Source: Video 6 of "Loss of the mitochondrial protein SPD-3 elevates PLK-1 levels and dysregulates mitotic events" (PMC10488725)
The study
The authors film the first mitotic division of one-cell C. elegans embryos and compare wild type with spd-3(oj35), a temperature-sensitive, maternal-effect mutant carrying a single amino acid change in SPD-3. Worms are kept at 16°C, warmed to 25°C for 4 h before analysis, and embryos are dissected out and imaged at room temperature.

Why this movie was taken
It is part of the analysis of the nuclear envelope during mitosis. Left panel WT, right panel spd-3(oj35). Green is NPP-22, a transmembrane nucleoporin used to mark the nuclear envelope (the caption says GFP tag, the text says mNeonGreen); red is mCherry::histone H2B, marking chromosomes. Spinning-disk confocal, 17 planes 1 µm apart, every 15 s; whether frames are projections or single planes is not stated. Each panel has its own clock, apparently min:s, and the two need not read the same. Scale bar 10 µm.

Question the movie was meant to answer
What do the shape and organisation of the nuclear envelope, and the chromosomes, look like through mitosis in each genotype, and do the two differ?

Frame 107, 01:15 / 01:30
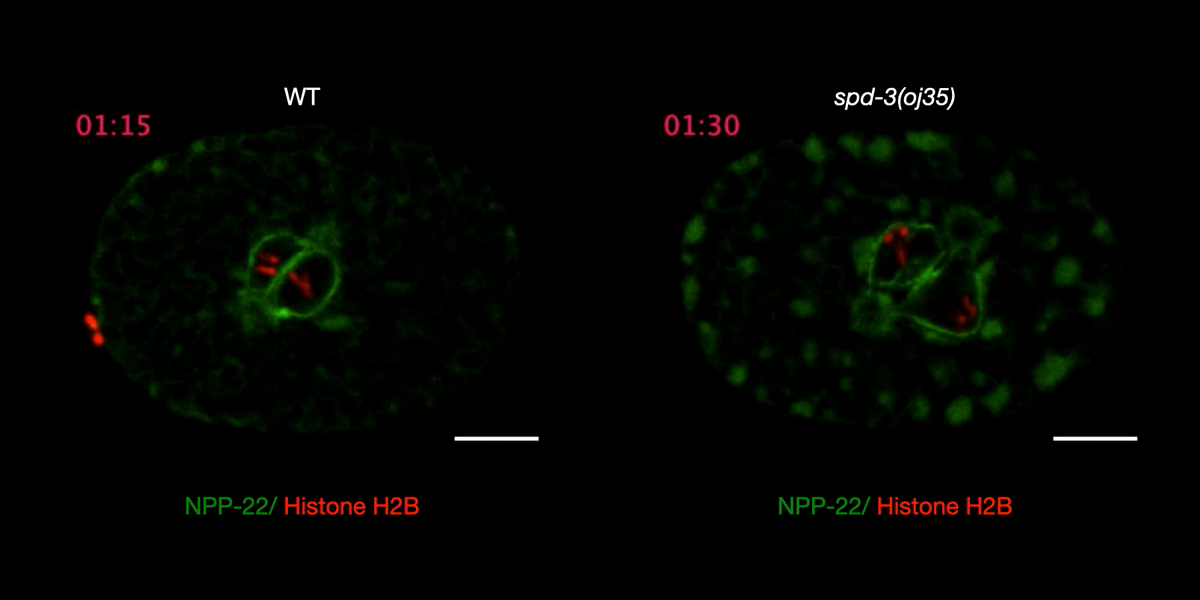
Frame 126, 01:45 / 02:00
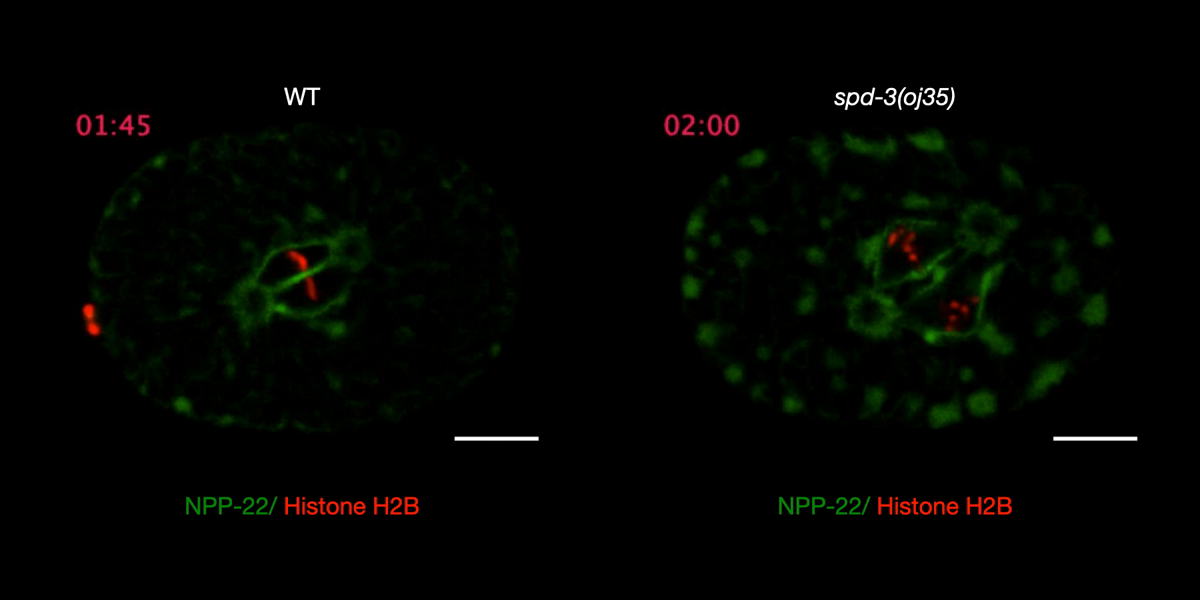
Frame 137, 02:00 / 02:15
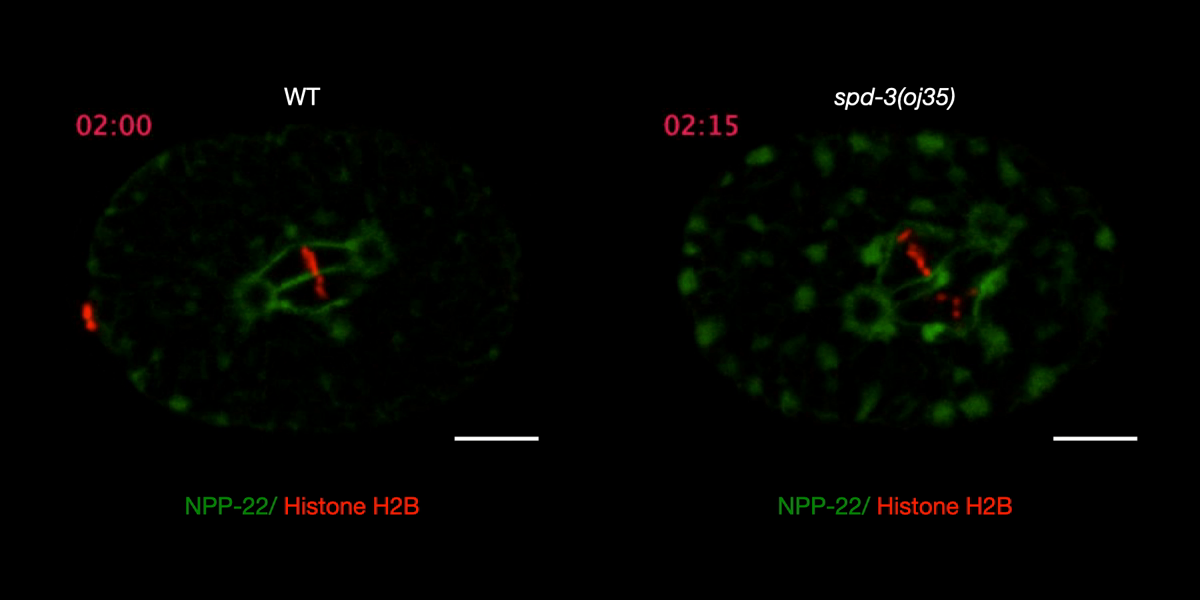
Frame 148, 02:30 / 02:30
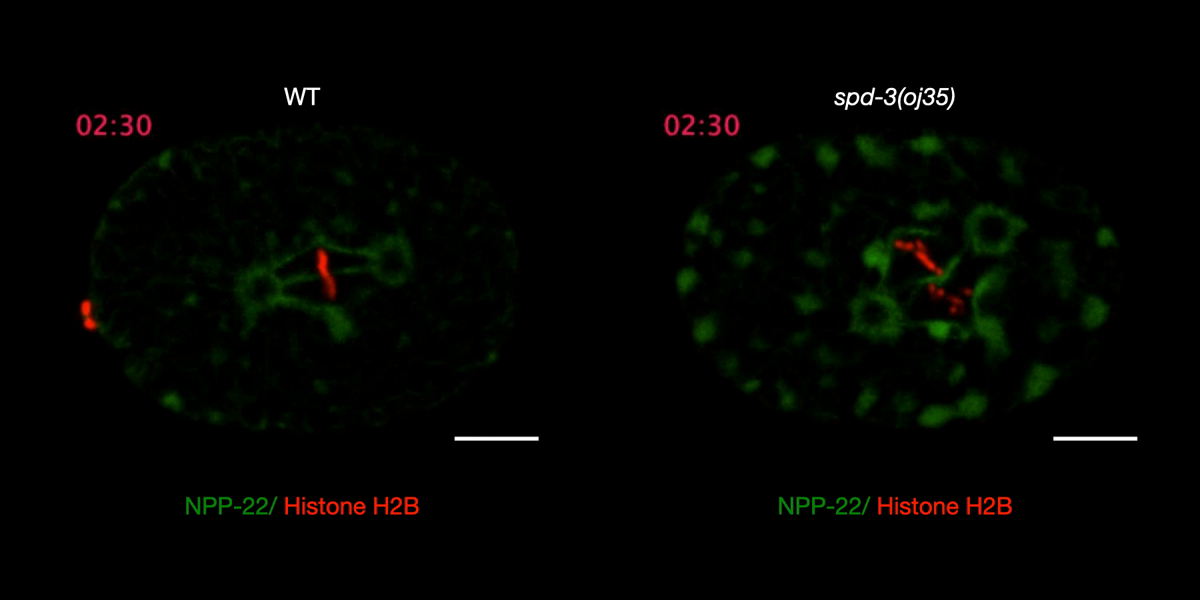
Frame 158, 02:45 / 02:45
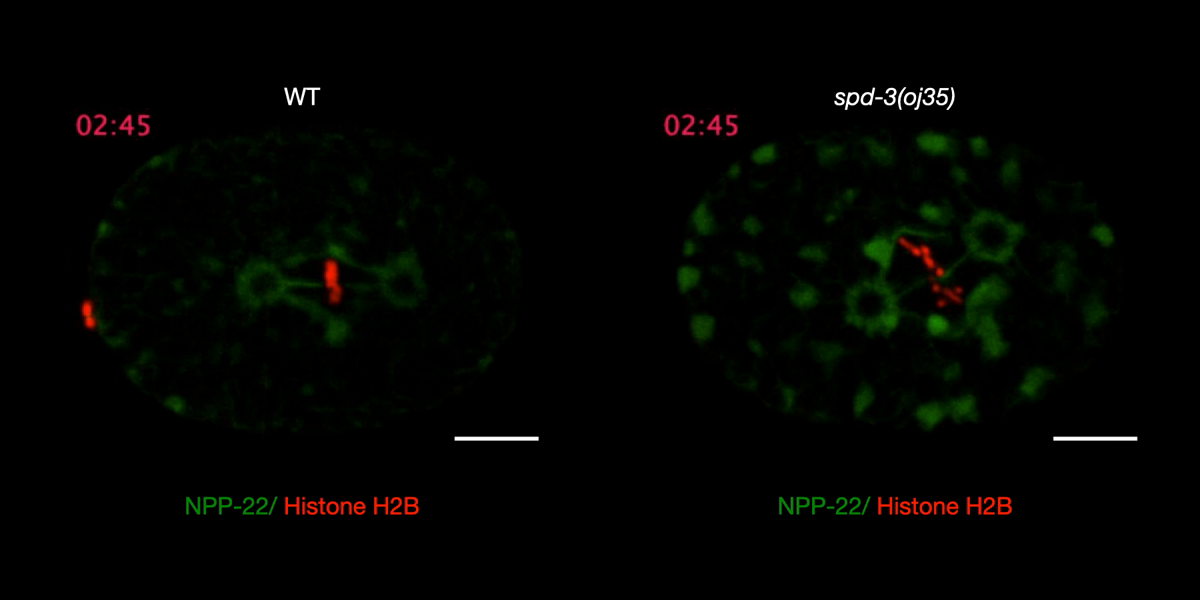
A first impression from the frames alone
The two parental chromosome sets congress out of step, and the late one belongs to the pronucleus that folded earlier. Seen: at clock 02:15 the set nearer the anterior has become a bar while the other is still scattered dots. The late set gathers at 02:30-02:45 and joins its partner only around 03:15. It comes from the pronucleus whose envelope dented at 00:00, folded at 00:15-00:30 and became triangular. Both sets share the same two centrosomes and cytoplasm, so a purely global shortage (energy, tubulin, kinase) does not easily explain the asymmetry. Inference: local envelope geometry, distance from the poles or parental origin may decide which set is captured first. The posterior pronucleus is probably sperm-derived, but pronuclear origin is not marked here.

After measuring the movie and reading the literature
Parental chromosome sets align out of step
In three of four filmed mutant worm zygotes one parent's chromosomes lined up clearly later than the other's, but which set was late differed, so early folding of one nucleus does not explain it.

What cannot be tested comes first: these files have no full z-stacks and no label for one parent's chromosomes, so cause and parental origin remain untested. The evidence is four mutant embryos.

In C. elegans the egg and sperm chromosomes enter the first mitosis in two pronuclei and share one spindle. In spd-3(oj35) the two sets first sit far apart, which the source paper calls 'socially distanced' positioning and reports in 11 of 11 embryos. The first reader saw in Video 6 that one set forms a bar while the other is scattered, and linked the delay to the pronucleus that folded first.

The lag is there. The anterior set is a bar at 02:15. The posterior is 0.91 and 0.80 µm thick at 02:30 and 02:45, against 0.45 and 0.40 µm, falls to 0.49 at 03:00 and matches its partner at 03:45. In the wild-type panel the sets differ in one image and are equal in the next. Video 6 appears to be a single plane, so some late chromosomes may be hidden at 02:15.

The explanation does not carry over. A lag beyond the wild-type one is seen in 3 of 4 mutants, with the posterior set late in one (Video 6) and the anterior in two. In Video 2 the posterior set is thin at 03:30-03:45 (0.47, 0.43 µm) while the anterior is 0.78 and 0.92. In Video 7 the lamina is visible: the posterior pronucleus, corresponding to the one marked male in Fig 4B, is deformed and loses lamin first, yet its chromosomes are thinner at 02:30 (0.34 against 0.71 µm). Video 5 keeps the Video 6 order but by only about one image. Distance from the spindle axis fails too: the posterior set is farther out in Videos 2, 5 and 6, but finishes first in Video 2.

Some measurements go against a clean order. In Videos 2 and 7 the set that finishes late was the thinner one earlier, and the Video 5 offset from the midplane disfavours the anterior set.

The likeliest reading, inferred, is that two distant sets congress separately and finish at different times, the late one varying between embryos. A global cause, such as the excess PLK-1 the authors propose, is compatible. The paper already reports parental asymmetry in lamin loss and PLK-1 but, in what I read, does not time each set; Fig 3 and others were not opened. PMC7544505 is the nearest other case: parental sets aligning while kept apart by membrane. What remains is a small lag without a demonstrated rule.

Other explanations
1. Earlier folding or paternal origin makes a set late (first reader; ~0.08). For: V6 (1 embryo, ~45 s) and V5 weakly (01:45: 0.29 anterior versus 0.62 posterior; posterior 0.34 one image later). Against: V7 reverses it with the envelope visible; V2 has the posterior set finishing first (0.47 versus 0.78 at 03:30, 0.43 versus 0.92 at 03:45), though V2 has no envelope marker.
2. The set starting farther from the interpolar line is late (~0.15 as main cause). For: posterior farther in V6 (about 7.5 versus 5 µm) and V5 (about 8 versus 4.4 µm). Against: in V2 the posterior is also farther (about 8 versus 5.4-6.1 µm at f127-137) but finishes first. V7 not measured (no poles visible). Distances are two-dimensional only.
3. Single-plane artefact (~0.2 as main cause in V6). For: few late-set chromosomes in plane at 02:15; projection status not stated. Against: at 02:30-02:45 many are in plane and off-plate, and V2, which looks projected, is also out of step.
4. A global deficit with random capture also gives a lag of random sign. It is compatible with the best explanation; asymmetry in one embryo does not exclude a global cause.
These overlap, so probabilities do not sum to one.

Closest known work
PMC10488725 (source, opened): nearest. Same embryos, SDC, and male/female asymmetry in lamin loss and PLK-1; does not score, in what I read, which set aligns first.
PMC7544505 (opened by keyword): parental chromosomes labelled by photoconversion; in lmn-1 8A embryos the sets stay separated by membrane yet align in 7/12. Same: parental sets held apart by envelopes on one spindle. Differs: lamina stabilised; no timing difference between sets in the passages read.
PMC8956289 (abstract only): cortical pulling and pronuclear envelope scission.
PMC10355831 (abstract only): PLK-1-dependent pore disassembly in pronuclei.
Left as new: only that alignment of the two sets can differ by more than one image, in either order. Three searches found no such report; not exhaustive.

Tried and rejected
First ring-template search over the whole crop failed; local tracking worked. V5 poles were placed by hand and interpolated. Offset and RMS from the midplane were set aside because they depend on pole placement and the right pole in V5 is out of focus; in V5 the offset goes the other way at f115-135 (anterior set +0.8 to +1.1, posterior +0.2 to +0.6 µm), so by that measure the anterior set is the worse placed. k-means splitting in V7 is approximate, sets touch late, and at f157-167 much of the posterior set is below threshold (146-184 px against about 360). Early V7 frames may include green bleed-through. In V2, chromatin behind the left pole was excluded, so the sets may be incomplete. WT was measured only in V6; V7 WT was viewed without measurement. Distance as sole cause rejected because V2 reverses it. No statistical test with four embryos.

